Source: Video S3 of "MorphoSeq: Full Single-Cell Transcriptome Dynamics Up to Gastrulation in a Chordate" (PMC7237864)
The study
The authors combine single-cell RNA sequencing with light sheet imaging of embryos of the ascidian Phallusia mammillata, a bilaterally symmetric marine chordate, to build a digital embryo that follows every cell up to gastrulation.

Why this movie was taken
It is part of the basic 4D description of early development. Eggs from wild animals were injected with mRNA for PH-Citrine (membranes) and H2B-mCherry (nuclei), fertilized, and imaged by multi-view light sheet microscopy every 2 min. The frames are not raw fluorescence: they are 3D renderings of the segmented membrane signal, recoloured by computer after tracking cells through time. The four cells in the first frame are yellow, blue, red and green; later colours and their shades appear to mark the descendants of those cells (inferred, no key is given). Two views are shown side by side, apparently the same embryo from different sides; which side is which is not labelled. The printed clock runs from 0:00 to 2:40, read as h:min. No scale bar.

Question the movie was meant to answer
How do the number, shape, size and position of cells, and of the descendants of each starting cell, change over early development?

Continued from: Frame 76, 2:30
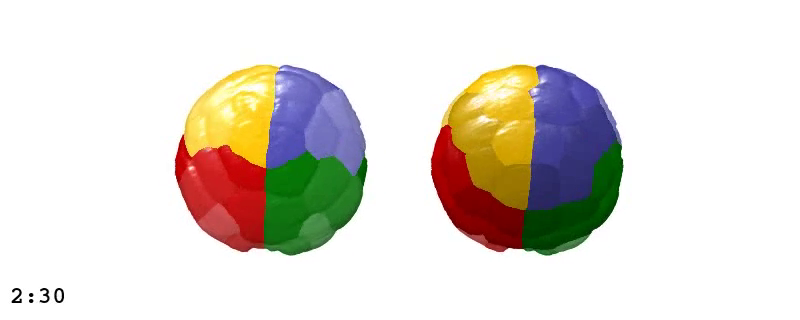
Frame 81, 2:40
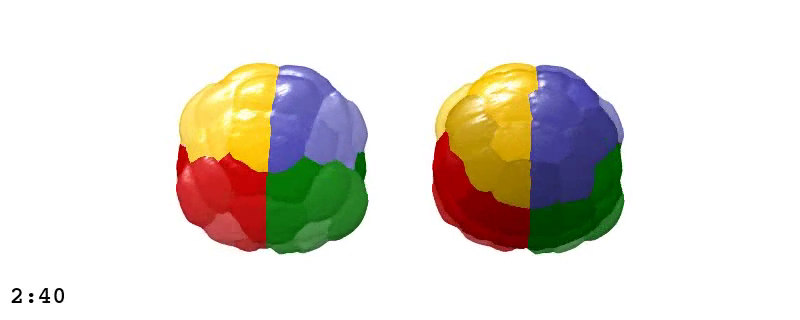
The embryo probably remains at about 64 cells, but its vegetal half starts rounding again, the same regional sequence that preceded its last two divisions. The lateral A-line cells and the large lateral B-line cells begin to bulge around 2:34–2:36. By 2:40 they are domed on both sides, with notches between them that make the embryo's outline squarer. The animal cells barely change and still form a flat sheet, so the offset between the two clocks persists.

Rising cortical tension before mitosis probably drives this, about 40 minutes after these lateral lineages last furrowed. No clear furrow is visible, so the seventh cleavage is not shown. The medial cells near the vegetal centre, probably endoderm precursors, look flatter. In other ascidian work, non-endodermal vegetal cells divide first, giving 76 cells, while endoderm delays division and later constricts apically to start gastrulation. The movie ends without an inward dip, so it shows the approach to gastrulation, with left–right symmetry largely intact.

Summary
The *Phallusia* embryo divides without obvious growth, using maternal cell-cycle timing and positioned division planes to distribute the egg's contents. Its four blastomeres furrow together at 0:16–0:18 and are tracked as eight at 0:22. The fourth cleavage gives 16 cells by 0:50, with smaller cells at one end, probably the germline-bearing posterior-vegetal B5.2 pair. Timing then becomes regional: vegetal cells furrow at 1:20–1:26 and animal cells from 1:32, reaching about 32 cells by 1:36. The next vegetal round runs mainly from 2:00 to 2:12 and the animal round from 2:18. The probable B6.3 midline pair divides last in the vegetal half, at 2:20–2:22, each pinching off a tiny posterior cell, probably the germline cell B7.6. The embryo reaches about 64 cells by 2:30.

Between divisions, cells dome, furrow, then flatten and pack into polygons. Cycling cortical tension and adhesion probably drive this, though neither was measured. Packing would shape the contacts used for induction, although those contacts and the signals were unseen. The vegetal half rounds again by 2:40, without a visible furrow or gastrulation dip.

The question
The movie answers partly. Cell number rises from four (0:00) to eight (0:22) and 16 (0:50), then probably to 32 (1:36) and 64 (2:30); later counts lean on the known lineage because many cells are hidden. Exposed cells become smaller and change from rounded (0:22) to polygonal (1:44), but surface views do not measure volume. Size inequality is clearest in the posterior midline line of cells (0:50 and 2:22). Each founder's descendants stay together as a quadrant, clear at 1:16 and 2:40, with the two sides largely matched. The anterior–posterior clone border becomes scalloped as the midline straightens. Exact volumes, internal contacts and individual fates remain unanswered, and turning limits judgement of position. The two views show opposite faces but share one outline with the sides kept aligned, so a notch at the margin counts as one observation.

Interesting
1. The animal half lags the vegetal half by about 12 minutes in the fifth cleavage and 18 in the sixth, close to the roughly 15 minutes reported in control *Phallusia* at the 32-cell stage (PMC5319837). There, β-catenin-dependent transcription creates the asynchrony and inhibiting Wee1 speeds the animal cycle. I am confident of the order; this movie does not report the cause. The B5.2 line appears slower than the other vegetal cells: B6.3 takes about 54 minutes against about 40. Test by timing mitosis from H2B in every lineage, with and without β-catenin or Wee1 activity.

2. The probable B4.1 pair notches at 0:40–0:44, before the other cells furrow at 0:46. The centrosome-attracting body may deform the cortex before cytokinesis; an early off-centre furrow is possible. I am moderately sure the notch is real. Test by imaging this body, microtubules and myosin, then ablating it.

3. Mirror-image partners often furrow about two minutes apart, but neither side leads consistently. The blue/green side is ahead in the posterior notch (0:40), B5.1 (1:22), probable B6.1 (2:04) and a-line furrows (2:20); the red side is ahead in a lateral b-line cell (1:32) and probable B6.4 (2:10). This looks more like noise in each cell's clock, or a segmentation or viewing effect, than an inherited left–right difference. My confidence is low. Test by timing nuclear-envelope breakdown in many embryos mounted in different orientations.

